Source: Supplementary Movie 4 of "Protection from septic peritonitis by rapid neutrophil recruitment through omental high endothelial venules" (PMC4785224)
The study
The authors inflame the abdominal cavity of mice and use intravital microscopy of the greater omentum, a fatty abdominal organ containing immune cell clusters called milky spots, to study how neutrophils behave in its blood vessels. Milky spots contain high endothelial venules (HEVs), specialised venules known for lymphocyte trafficking; the omentum also has conventional postcapillary venules.

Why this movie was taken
Similar recordings used LysM-eGFP mice; this one uses a neutrophil-specific reporter, the Ly6G-tdTomato mouse. Neutrophils are red, HEVs are labelled green by the MECA-79 antibody, and a blood tracer (blue) outlines the microcirculation. TNFα was given 45 min before imaging to induce inflammation. Single panel, living anaesthetised mouse. The printed clock runs from 00:00 to 07:00, most likely min:s, so about 30 s per frame over 15 frames. Scale bar 50 µm. The video was corrected for noise, bleaching of the green channel and motion artefacts.

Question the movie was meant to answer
Where are neutrophils relative to HEVs and other vessels in the inflamed omentum, and do their positions change over minutes?

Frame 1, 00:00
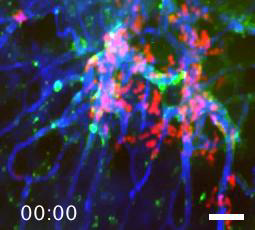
The omentum is mounting an early inflammatory response, and neutrophils are already concentrated in and around the larger vessels of what is probably a milky spot. Capillaries here drain into wider venules, some of them HEVs, whose endothelium displays the sulfated L-selectin ligands (PNAd) that MECA-79 binds. Lymphocytes normally use these to tether and roll before entering the tissue. Neutrophils also carry L-selectin, and in other tissues TNFα makes venular endothelium present P- and E-selectin and ICAM-1, which supports rolling, firm arrest and exit. The experiment asks which vessels neutrophils use here, and whether they stay put or move over minutes.

About 45 min after TNFα, Ly6G-tdTomato neutrophils crowd two wide vascular trunks, where their signal overlaps the blood tracer and lies beside patchy MECA-79 staining. The slender capillary loops radiating away are nearly empty of them, which favours adhesion in venules over general trapping in small vessels. Other neutrophils, some elongated, occupy tracer-free tissue between the trunks and have probably already emigrated. A smaller group sits along a vessel segment with little MECA-79, so recruitment may not be restricted to HEVs. Overlap in this view cannot separate cells inside the lumen from cells pressed against the outer wall, and one frame cannot show whether they are adherent, crawling or passing.

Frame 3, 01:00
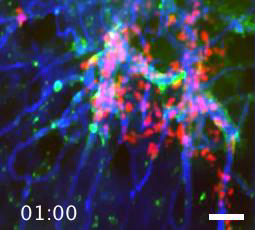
Neutrophils are moving within the tissue and along the vessels, while the population keeps its preference for the wide trunks. The tracer-filled trunks and capillary loops hold their places, so the rearrangement comes from the cells and not from tissue drift. The MECA-79 pattern looks like one still image carried forward, so it maps the HEVs but cannot test drift or focus. Between the trunks, a tall neutrophil mass is replaced by smaller, rounder cells. It was therefore probably several cells in contact, which have since separated, and not one stretched cell as my first note allowed. Neutrophils also appear in a formerly empty gap below the MECA-79-rich connecting vessel, one of them against its wall.

The middle of the left trunk, about a quarter covered by neutrophil signal at 00:00, is about 70% covered by 01:00. Cells therefore probably arrive there or shift along the trunk, so firm adhesion alone does not explain the crowding. Along the low-MECA-79 segment, neutrophils rearrange and the signal over the vessel dims. Crawling by actin-driven protrusion would explain the local shifts, though cells beside a wall could be leaving the vessel or passing along its outside. The 00:30 image repeats 00:00, so I would not calculate speeds here.

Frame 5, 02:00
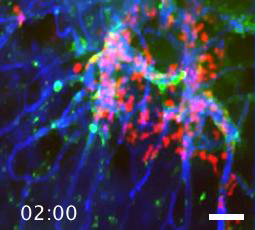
Individual neutrophils are leaving the edges of MECA-79-bearing vessels, while most of the population stays massed in the two trunks. One that touched the stained wall on the outer side of the left trunk at 01:00 has become a separate, rounded cell in tracer-free tissue. Another, overlapping the MECA-79 staining of the connecting vessel, has slipped just below it. Each shifted roughly 10 µm in a minute, a plausible speed for amoeboid crawling. This fits the last steps of exit through HEVs, but cells already outside could look the same in this view.

Neutrophils change shape as they move: the stretched cell below the connecting vessel rounds up, and the mass farther down divides into two slender cells. Their streaked look may partly reflect movement during the scan. Along the low-MECA-79 segment, the group rearranges, with a pair now lying beside the vessel, so movement is not confined to HEVs.

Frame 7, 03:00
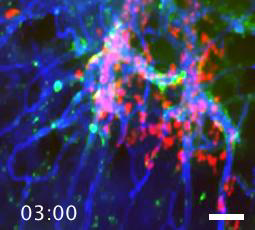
Neutrophils keep crawling locally around the venules, but their paths are not simply outward. The rounded cell that had separated from the stained wall left of the left trunk has moved about 9 µm to meet a nearby tracer-filled branch. That neither confirms nor rules out exit from the HEV: a cell that has just left, or one patrolling outside, could do the same. Similarly, one of the slender cells below now overlaps the end of a capillary, while cells beside the right trunk stretch into a chain, probably polarised for migration.

Between the trunks, neutrophils bunch into a tighter group near the right one, by attraction or chance crowding. The left trunk looks more continuous, but its core thins at 02:30 and only returns to its 02:00 level, so I see fluctuation without clear accumulation. Along the low-MECA-79 segment, one neutrophil stays in place over the vessel, consistent with firm adhesion inside or attachment outside.

Tracer haze in vessel-free tissue has been deepening and is now about 1.6 times its 00:00 level, mostly outside the fat beyond the right trunk. Plasma leaking from inflamed vessels is a likely cause, though tracer or scattered light from other depths could contribute.

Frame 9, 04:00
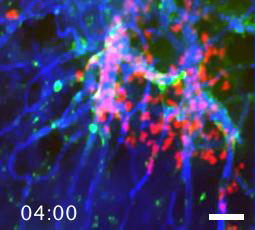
Neutrophils keep moving between vessel walls and tissue without settling into a fixed cluster. The group I described as bunching beside the right trunk stretches into a chain, then loosens into separate, mostly rounded cells by 04:00. Chance crowding or a brief encounter now seems likelier than a stable swarm.

Near the right end of the connecting vessel, neutrophil signal stays over the lower edge of the MECA-79-rich wall and by 04:00 continues into a cell body just below it. One cell may be straddling the wall in late exit, though a cell outside, or two in contact, could look similar. A second candidate lies on the outer side of the right trunk: a neutrophil touching the stained wall at 03:00 is gone by 03:30, when an elongated cell appears about 14 µm away in tissue that was empty at 03:00, then rounds up. If this is one cell, it detached from an HEV, but arrival from another depth remains possible.

The neutrophil that met the branch left of the left trunk stays there, suggesting a perivascular pause. The slender pair lower down now lines up with the capillary, perhaps using its wall as a track. Along the low-MECA-79 segment, one neutrophil remains over the vessel while neighbours spread apart, so moving and arrested cells coexist.

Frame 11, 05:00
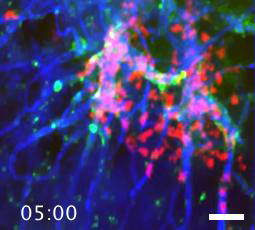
Neutrophils crawl in several directions at once, so the tissue around the trunks looks like an active patrol zone with no single outward stream. Outside the right trunk, the chain breaks up, and one cell, if tracked correctly, covers roughly 24 µm in the minute, fast amoeboid migration that runs alongside the vessel more than away from it.

Below the right end of the connecting vessel, neutrophils move down into the tissue. The signal I read as possibly straddling the MECA-79-rich wall has left its lower edge by 04:30, leaving a separate rounded cell below, which fits completed detachment. Overlap partly returns there by 05:00, and it grows at the vessel's tip, so another cell has probably reached the site, perhaps a favoured exit point. The neutrophil paused left of the left trunk now appears stretched back to the stained wall, though two signal peaks make a second cell touching it just as likely.

Along the low-MECA-79 segment, the persistent neutrophil still holds its place, while neighbours line up over the vessel in single file. Both trunks remain crowded. Signal where the right trunk branches rises over the minute but is no denser than at 00:00, so it looks like turnover more than build-up.

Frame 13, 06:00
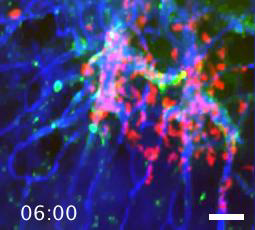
Neutrophils redistribute while the overall pattern of occupied vessels holds, so most of this looks like exchange between positions. In the left trunk, their column thins by 05:30 and stays thin at 06:00, exposing a tracer-rich core with neutrophil signal along both sides. Cells may have moved along the lumen or remained attached only at the walls. The tracer-filled vessels stay equally sharp, so a focus shift is a less likely cause.

At the right end of the connecting vessel, the overlap with MECA-79 persists throughout, suggesting a dwelling cell or one quickly replaced. The signal stretched to the stained wall left of the left trunk becomes one rounded cell, probably by retraction of a trailing end. Outside the right trunk, one neutrophil travels about 15 µm outward, mostly in the first 30 seconds, then slows.

Between the trunks, neutrophils clear a small tissue patch and two meet just below it, too few to call a swarm. The leading neutrophil on the capillary below advances by about 11 µm, so movement there is directed down the vessel. Along the low-MECA-79 segment, the persistent neutrophil stays while its neighbours shift.

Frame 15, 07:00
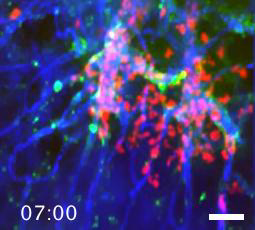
Neutrophils keep exchanging places around stable venular sites, including a vessel with little MECA-79. Along that segment, the persistent cell stays put while its neighbour, at the vessel's edge at 06:00, shifts along it by 06:30 and lies in tissue beside it by 07:00, roughly 11 µm away. That could be late exit there, but the cell may already have been outside, and between 04:00 and 04:30 neighbours shifted the opposite way, onto the vessel.

In the left trunk, neutrophil signal fills the core again by 07:00, so the thinning was a fluctuation, probably turnover. At its base, neutrophils stretch down into tissue. At the right end of the connecting vessel, overlap stays at the MECA-79-rich tip but nearly disappears along the lower edge at 06:30, so only the tip supports a dwelling cell.

Between the trunks, the paired neutrophils separate and small, rounded cells re-enter the cleared patch, again unlike a swarm. Since 02:00 the lowest neutrophils have reached almost 40 µm farther down along the capillary, so a directed advance accompanies the exchange. Outside the right trunk, cells leave a gap as some shift outward. Tracer haze in vessel-free tissue is now about 2.4 times its 00:00 level, probably from plasma leakage. Entry routes remain unresolved.

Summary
In the TNFα-inflamed omentum, venules probably act as landing and exit sites for neutrophils. Known steps in other tissues are selectin rolling, integrin arrest and crawling through the wall, but this movie shows mainly the later distribution. At 00:00, neutrophils already crowd two wide trunks with patchy MECA-79 and occupy the tissue between them, while most outlying capillaries are nearly empty. The middle of the left trunk fills by 01:00, thins at 05:30 and refills by 07:00, so cells turn over there. From 01:00 to 05:00, cells separate from walls and clumps, crawl, and sometimes meet vessels again. The best exit candidates lie at stained walls: the cell leaving the left trunk's wall by 02:00, one detaching outside the right trunk between 03:00 and 03:30, and one at the connecting vessel between 04:00 and 04:30. Exchange is accompanied by net spread: the area of neutrophil signal grows by about 30%, cells occupy more tissue outside the right trunk, and the lowest cells between the trunks advance almost 40 µm from 02:00 to 07:00. Tracer haze in vessel-free tissue more than doubles, suggesting plasma leakage. No stable swarm forms.

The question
The movie answers this partly. Neutrophils concentrate in and around the wide, MECA-79-bearing trunks and in the tissue between them, from 00:00 to 07:00. Neutrophil signal covers about half of the stained vessel area but under a tenth of vessel area with little MECA-79, although the stained vessels are also wider. A smaller group uses a low-MECA-79 segment, so association with HEVs is strong but not exclusive. Positions clearly change over minutes: compare tissue outside the right trunk at 00:00, 02:00, 05:00 and 07:00. Whether neutrophils enter preferentially through HEVs is not settled here. In other work with IL-1β, about 80% of early peritoneal neutrophil accumulation was attributed to omental HEVs, based partly on MECA-79 blockade [PMC11196655]. Overlap with tracer does not prove a cell is inside the lumen, the MECA-79 pattern appears to be a still image, no wall crossing is unambiguous, and frames 30 s apart make identities uncertain. With no uninflamed control, TNFα's contribution cannot be judged.

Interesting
First, MECA-79 brightness does not set neutrophil density. Stained vessels away from the trunks, such as those beyond the right trunk's upper end, stay nearly empty, and the brightly stained connecting vessel carries fewer cells than the trunks. Flow, other adhesion molecules or local chemokines may matter. I am moderately sure; antibody access could mislead. Test with flow measurements, E-selectin and ICAM-1 staining, and MECA-79 blockade.

Second, neutrophil signal stays at one spot over the low-MECA-79 segment from 00:00 to 07:00, dimming around 01:00, while neighbours move. This could be firm arrest, perivascular attachment or successive cells using one niche. I am moderately sure of the occupancy, less of identity. Test with photoconversion, faster imaging and integrin blockade.

Third, neutrophils between the trunks advance down along a capillary from about 02:30, roughly 7 µm per minute, perhaps using its wall or pericytes as a track. In TNFα-stimulated cremaster venules, neutrophils crawl along pericyte processes [PMC9672103]. I am fairly sure of the advance, less of the track. Test with three-dimensional tracking alongside pericyte and basement-membrane labels.

Fourth, tissue tracer rises to about 2.4 times its starting level, strongest below the trunks and almost absent in fat beyond the right trunk. Leakage is likely but light from other depths could contribute. I am moderately sure. Test with tracers of different sizes and a vehicle control.

